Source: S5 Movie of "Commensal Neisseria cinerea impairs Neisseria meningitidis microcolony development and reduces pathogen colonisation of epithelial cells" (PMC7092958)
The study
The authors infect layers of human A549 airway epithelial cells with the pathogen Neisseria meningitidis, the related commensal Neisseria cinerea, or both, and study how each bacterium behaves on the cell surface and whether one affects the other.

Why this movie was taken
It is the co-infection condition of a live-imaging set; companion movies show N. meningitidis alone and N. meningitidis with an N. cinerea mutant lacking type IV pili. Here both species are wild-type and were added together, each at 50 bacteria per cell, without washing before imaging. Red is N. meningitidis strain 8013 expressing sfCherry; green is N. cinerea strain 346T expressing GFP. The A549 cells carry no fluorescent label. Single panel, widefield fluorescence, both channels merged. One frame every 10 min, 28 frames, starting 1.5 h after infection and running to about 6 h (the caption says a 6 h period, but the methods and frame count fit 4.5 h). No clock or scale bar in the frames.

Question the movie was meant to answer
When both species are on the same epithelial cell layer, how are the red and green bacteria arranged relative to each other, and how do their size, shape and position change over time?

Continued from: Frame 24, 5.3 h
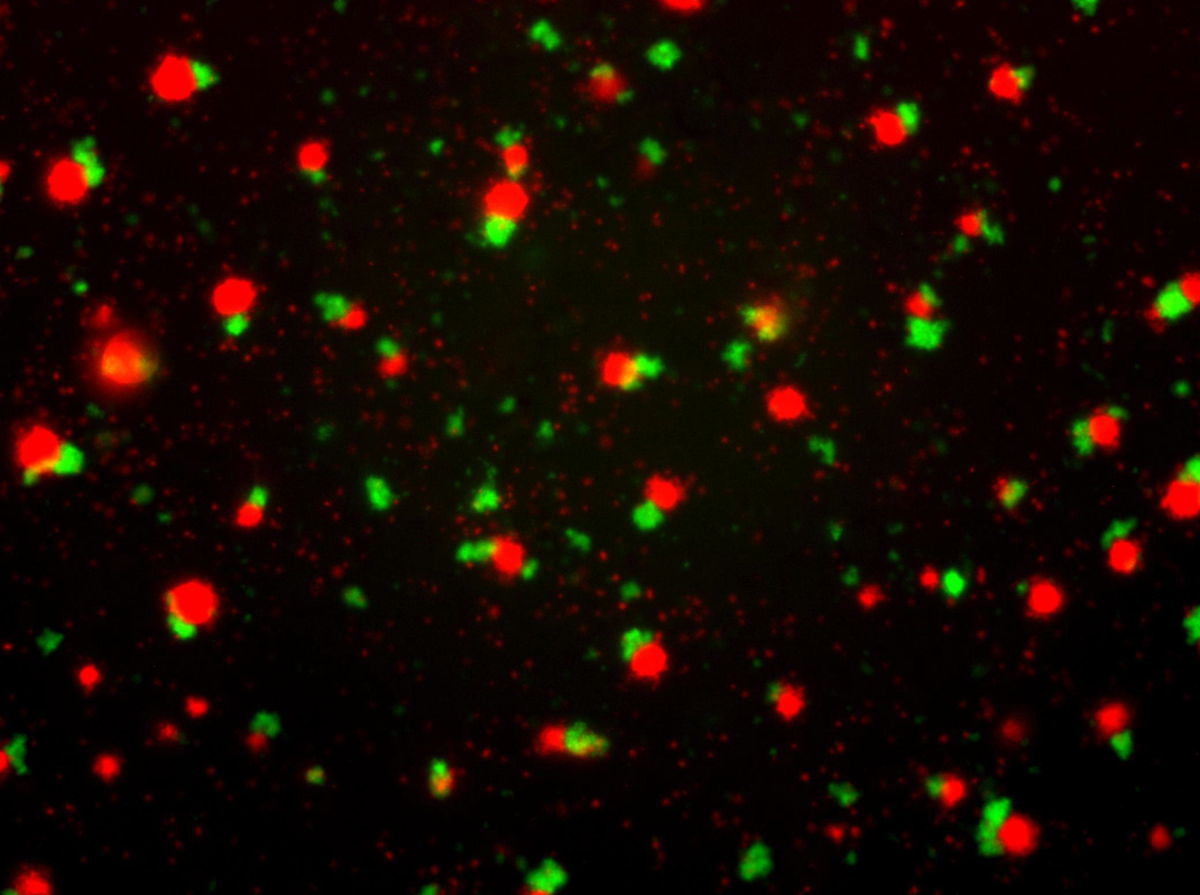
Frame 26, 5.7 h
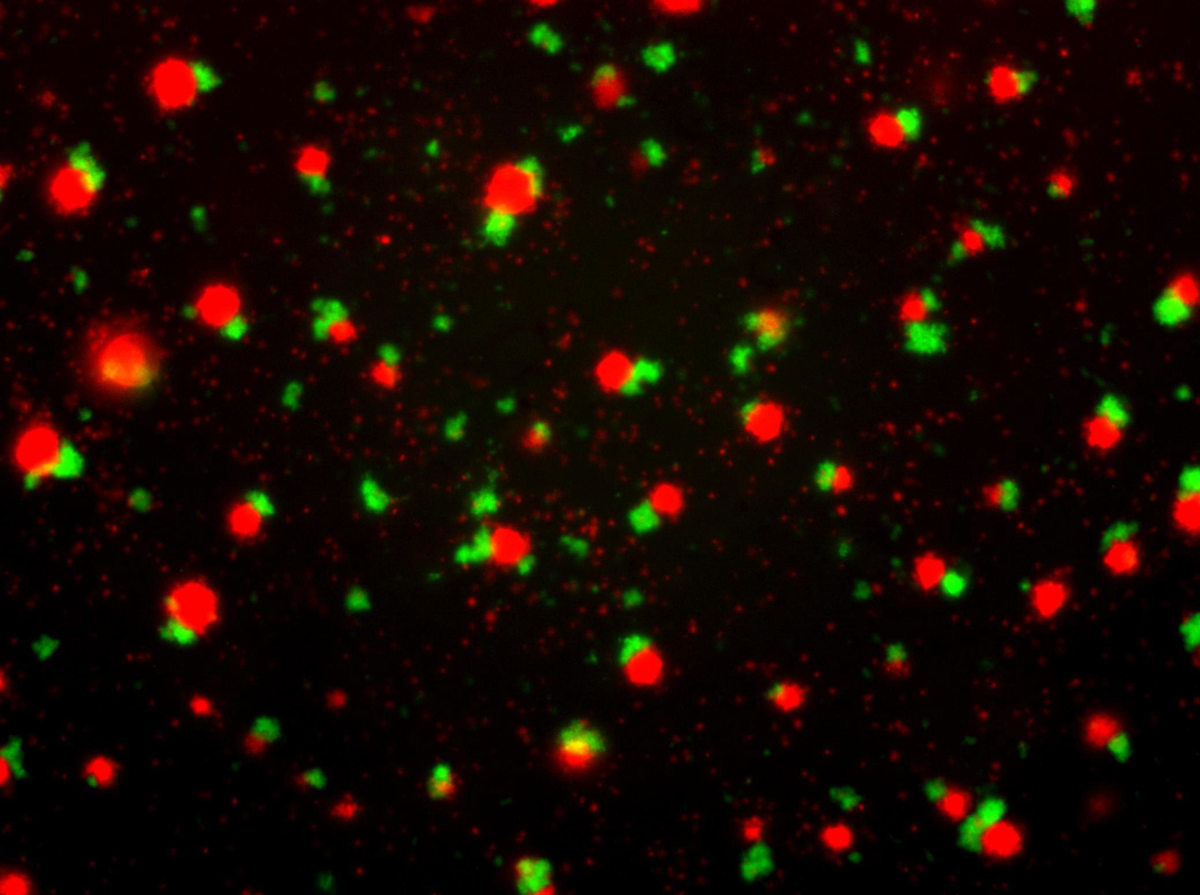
Meningococcal clusters keep coalescing and carrying *N. cinerea* with them. In the upper centre, the small dense cluster joins the larger mass by 5.5 h and the whole rounds up by 5.7 h, with *N. cinerea* on two sides: the clump left behind earlier has been drawn back in, so meningococcal fusion can also rejoin separated partners. At right, the meningococci beside the compact *N. cinerea* clump enlarge in both ten-minute steps, too fast for division; a nearby cluster disappears in the second and was probably absorbed.

The large unpaired cluster right of centre now shifts and has *N. cinerea* on its flank. Already dense beforehand, it shows that contact can follow aggregation. Other *N. cinerea* clumps gain small meningococcal clusters, including the one just below it by 5.5 h.

Pairs also reshape: an elongated one in the lower half compacts by 5.5 h into a rounded, overlapping stack, while one at right gathers *N. cinerea* from two flanks onto one, as expected if like-with-like adhesion minimises the cross-species boundary.

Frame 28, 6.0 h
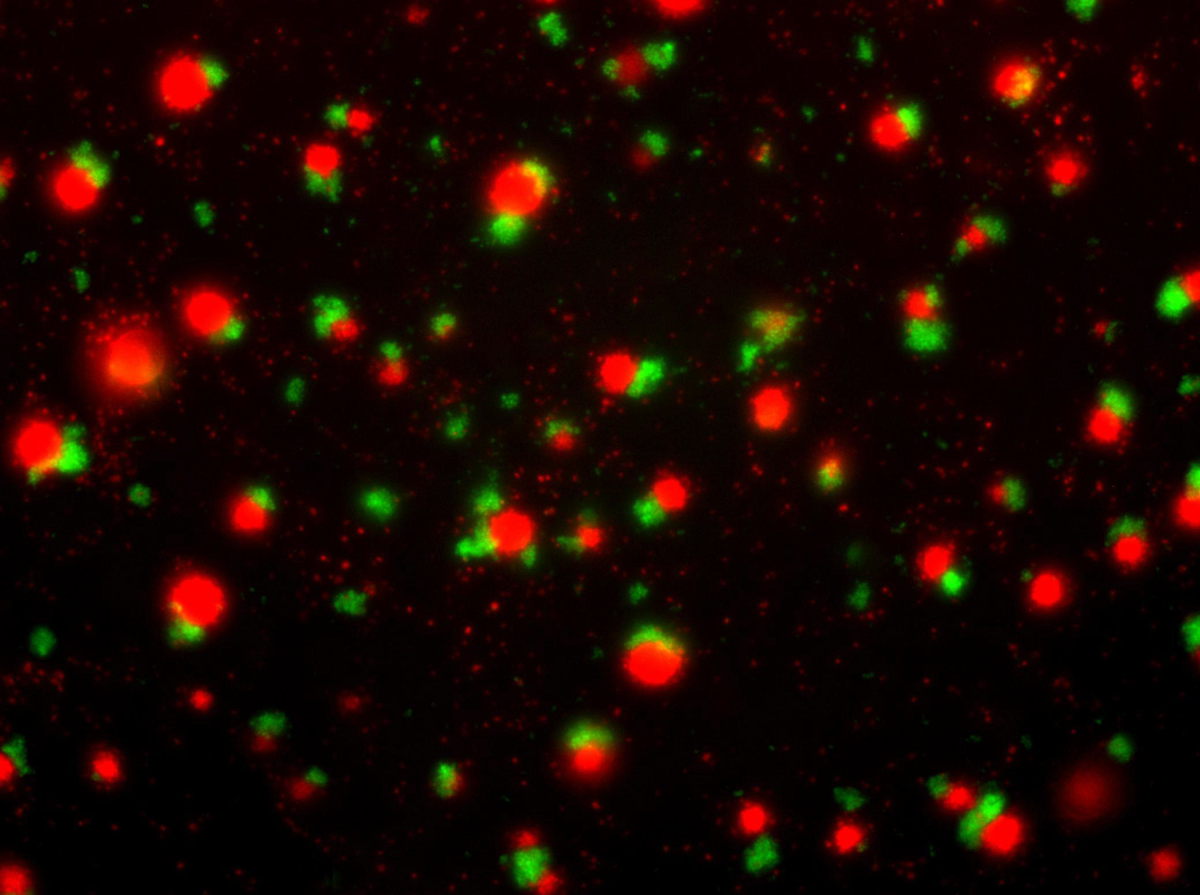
Mixed microcolonies go on fusing to the end of the movie, and the species mostly still sort apart. In the lower half, two small pairs give way to one larger pair by 5.8 h. It holds about 1.7 times their combined sfCherry, so merging alone does not explain it; a further cluster probably joined, or this one arrived from elsewhere. By 6.0 h that pair has gone and the neighbouring pair has enlarged into one rounded meningococcal mass under a single *N. cinerea* cap. This is too fast for division, and a shared boundary is what stronger like-with-like adhesion should produce.

*N. cinerea* clumps still gain partners. Near the centre, loose meningococci condense beside one by 6.0 h, and at upper left a cluster arrives by 5.8 h and then closes on another.

At lower right, however, a meningococcal cluster leaves its *N. cinerea* partner in place while a nearby out-of-focus meningococcal cluster enlarges, so it probably fused there. Contact with *N. cinerea* is therefore common but breakable, and some aggregates probably extend above the layer. About one in six large meningococcal clusters and one in five large *N. cinerea* clumps touch no partner. Single meningococci number about twice those at the start, so recruitment has not exhausted them.

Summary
Two *Neisseria* species colonise one epithelial layer as small, largely separate aggregates, then join into mostly segregated mixed microcolonies. At 1.5 h most meningococci are scattered points, while more *N. cinerea* is already in small irregular clumps. By 2.2 h meningococci are gathering into dense clusters, some of which arrive already formed. By 2.8 h most large meningococcal clusters touch an *N. cinerea* clump, far above chance. *N. cinerea* stays put more: its clumps typically move half as far per ten minutes as meningococcal clusters, though some shift and some pairs travel together.

From 3.0 h pairs fuse with like joining like, including two mixed microcolonies at 4.8 h and two at lower left by 5.0 h, where sfCherry is conserved. Meningococcal masses become large and round, with *N. cinerea* as caps or lobes. Contacts pivot, break and re-form. Single meningococci are not depleted; they roughly double by 6.0 h, while isolated *N. cinerea* becomes scarcer. Total sfCherry rises about ninefold from 2.3 to 6.0 h, a doubling every 70 minutes or so, so division, with some settling, probably supplies most of the mass; capture, fusion and arrivals explain the abrupt enlargements.

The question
The movie answers the arrangement question clearly: the species come to lie side by side, joined but mostly segregated. They are mostly separate at 1.5 h, paired by 2.8 h, and in larger two-domain microcolonies at 4.7, 5.3 and 6.0 h. Meningococcal domains grow and round up; *N. cinerea* domains stay smaller and more irregular, usually on the flank. Positions change through travel, pivoting and fusion.

It answers only partly whether overlapping signals mean mixing, because widefield merges depth; several overlaps later resolved, but the large left cluster stays overlapped from 4.3 h to the end. Alone it cannot show whether either species alters the other. In the companion movies, meningococci alone form round clusters too, so *N. cinerea* is not needed for aggregation. With non-piliated *N. cinerea*, the commensal lies in loose patches, without the compact caps seen here, so its pili probably build the two-domain form. At 6.0 h the typical meningococcal cluster here covers about two thirds of the area it reaches alone and half of that with the mutant. That suggests restraint, but rests on one field each with unequal bacterial totals.

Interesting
1. Meningococcal clusters fuse and round up while *N. cinerea* stays at their edge, even after pairs merge (4.8 to 6.0 h). In gonococci, unequal pilus binding forces sort strains, and shaping the mixed colonies needs active retraction (PMC4625442). The same cause here is a guess. *N. cinerea* 346T also kills meningococcal strain 8013 on contact through a type VI secretion system, tested with attackers in about 100-fold excess (PMC8263058), so killing at the boundary might sharpen it, though no death is visible here. Confocal imaging, binding forces, *pilT* mutants and a secretion mutant would test these.

2. *N. cinerea* clumps may act as anchors that capture moving meningococcal clusters. Small *N. cinerea* spots often recur in place between frames, whereas single meningococci do not. Yet trackable meningococcal clusters take similar ten-minute steps here, alone and with the mutant, so a general brake on their movement is not shown. Faster imaging, replicate fields and washing would show whether *N. cinerea* limits movement or fusion.

3. Some meningococcal aggregates are blurred, notably one at lower right by 6.0 h, perhaps extending above or floating over the layer. Fusion there, after a cluster left its *N. cinerea* partner, could mean release from the surface. I am unsure, since uneven cell height or focus could explain it. Z-stacks with labelled A549 membranes, under gentle flow, would decide.

